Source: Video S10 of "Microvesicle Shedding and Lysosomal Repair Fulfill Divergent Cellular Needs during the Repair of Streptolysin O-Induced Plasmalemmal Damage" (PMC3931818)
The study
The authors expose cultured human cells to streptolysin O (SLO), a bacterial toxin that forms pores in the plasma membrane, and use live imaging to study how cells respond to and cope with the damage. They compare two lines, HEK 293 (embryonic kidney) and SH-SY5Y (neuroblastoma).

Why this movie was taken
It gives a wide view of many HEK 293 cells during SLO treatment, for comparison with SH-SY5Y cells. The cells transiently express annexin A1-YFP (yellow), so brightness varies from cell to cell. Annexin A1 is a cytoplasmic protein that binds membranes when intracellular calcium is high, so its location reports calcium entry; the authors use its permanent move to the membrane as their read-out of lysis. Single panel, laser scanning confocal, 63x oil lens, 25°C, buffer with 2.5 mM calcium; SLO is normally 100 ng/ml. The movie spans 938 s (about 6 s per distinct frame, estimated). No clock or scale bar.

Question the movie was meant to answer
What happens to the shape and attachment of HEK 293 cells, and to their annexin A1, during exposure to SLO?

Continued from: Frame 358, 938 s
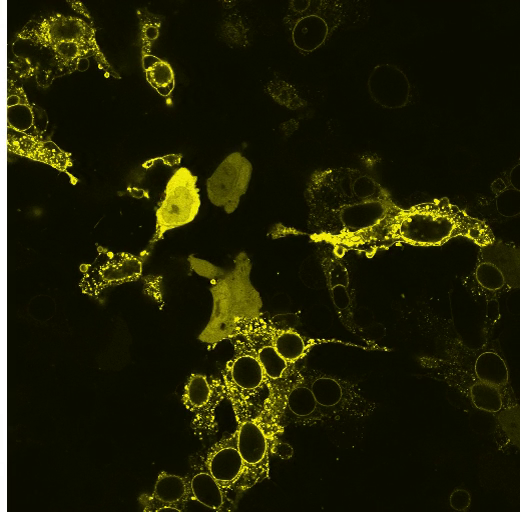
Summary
SLO forms pores in cholesterol-containing membrane. Calcium entering through them would drive annexin A1 from the cytosol onto membranes, and only cells that repair the damage can take it back. At 0 s the HEK 293 cells are mostly spread, with cytosolic probe. From about 70 s, fragments and edges bleb and some arms narrow. The first cells gain annexin rims at 84-118 s. In the upper-left cluster the cytoplasm drains by about 131 s and the packed nuclei by 158 s. The central cluster begins to fail at 206-221 s and the bright elongated cell between 318 and 444 s. The bean-shaped cell binds annexin internally at 376-400 s, recovers by 413-426 s, then fails lastingly by about 486 s. Where both compartments can be followed, the cytoplasm usually drains first and the nucleus later, leaving annexin on granules and envelopes. No further cell clearly fails after about 700 s. At 938 s several cells still hold cytosolic annexin, including the bright angular cell, its dim neighbour and the central cluster's two top cells. This staggering probably reflects different pore loads or repair capacity.

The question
In most visible HEK 293 cells, annexin A1 moves to membranes and stays there to the end, and a minority keep it cytosolic. The movie answers this part clearly (0, 176, 365 and 938 s). In the companion HEK 293 movie without SLO (Video S2), annexin stays cytosolic, so the toxin is the likely cause. Shape and attachment are answered partly. Cells bleb, some arms retract and lysed cytoplasm turns granular, but bodies and thin processes mostly stay in place and no lysed cell visibly floats away (compare 365, 699 and 938 s). SH-SY5Y cells in Video S11, by contrast, visibly retract and break up their long protrusions. Focal shifts imitate retraction and regrowth, as the 906 s frame showed, many drained cells lose a clear outer outline, no adhesions are labelled, and later detachment cannot be excluded.

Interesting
First, annexin binding is not always final. The bean-shaped cell's cytoplasm lost about a third of its signal, regained it within about 40 s, and failed about a minute later, after its thin process had turned hollow. The left top cell bound annexin locally for about 10 s at 568-573 s and survived with an annexin-lined knob. I am confident of both reversals; that plugging or shedding of pores caused them is a guess. A calcium sensor with labelled SLO would test it.

Second, the nucleus is usually a delayed compartment. Its annexin reaches the envelope about 35-40 s after cytoplasmic drainage in two central cluster cells and about two and a half minutes after in the bean-shaped cell; nucleolar shadows often fade first. Nuclear calcium may rise late, or probe may leave slowly. I am confident of the order, not the cause. Nuclear and cytosolic calcium sensors would test it.

Third, resistant cells touch lysed ones for minutes, which argues against freely shared calcium there. Meanwhile small annexin-rich particles drift in the medium, about three to five per frame after 240 s against almost none before 120 s or without SLO. They are probably shed microvesicles, which in other work remove pores (PMC6420883), but here they may also come from dying cells. Tracking each particle to its source would tell.

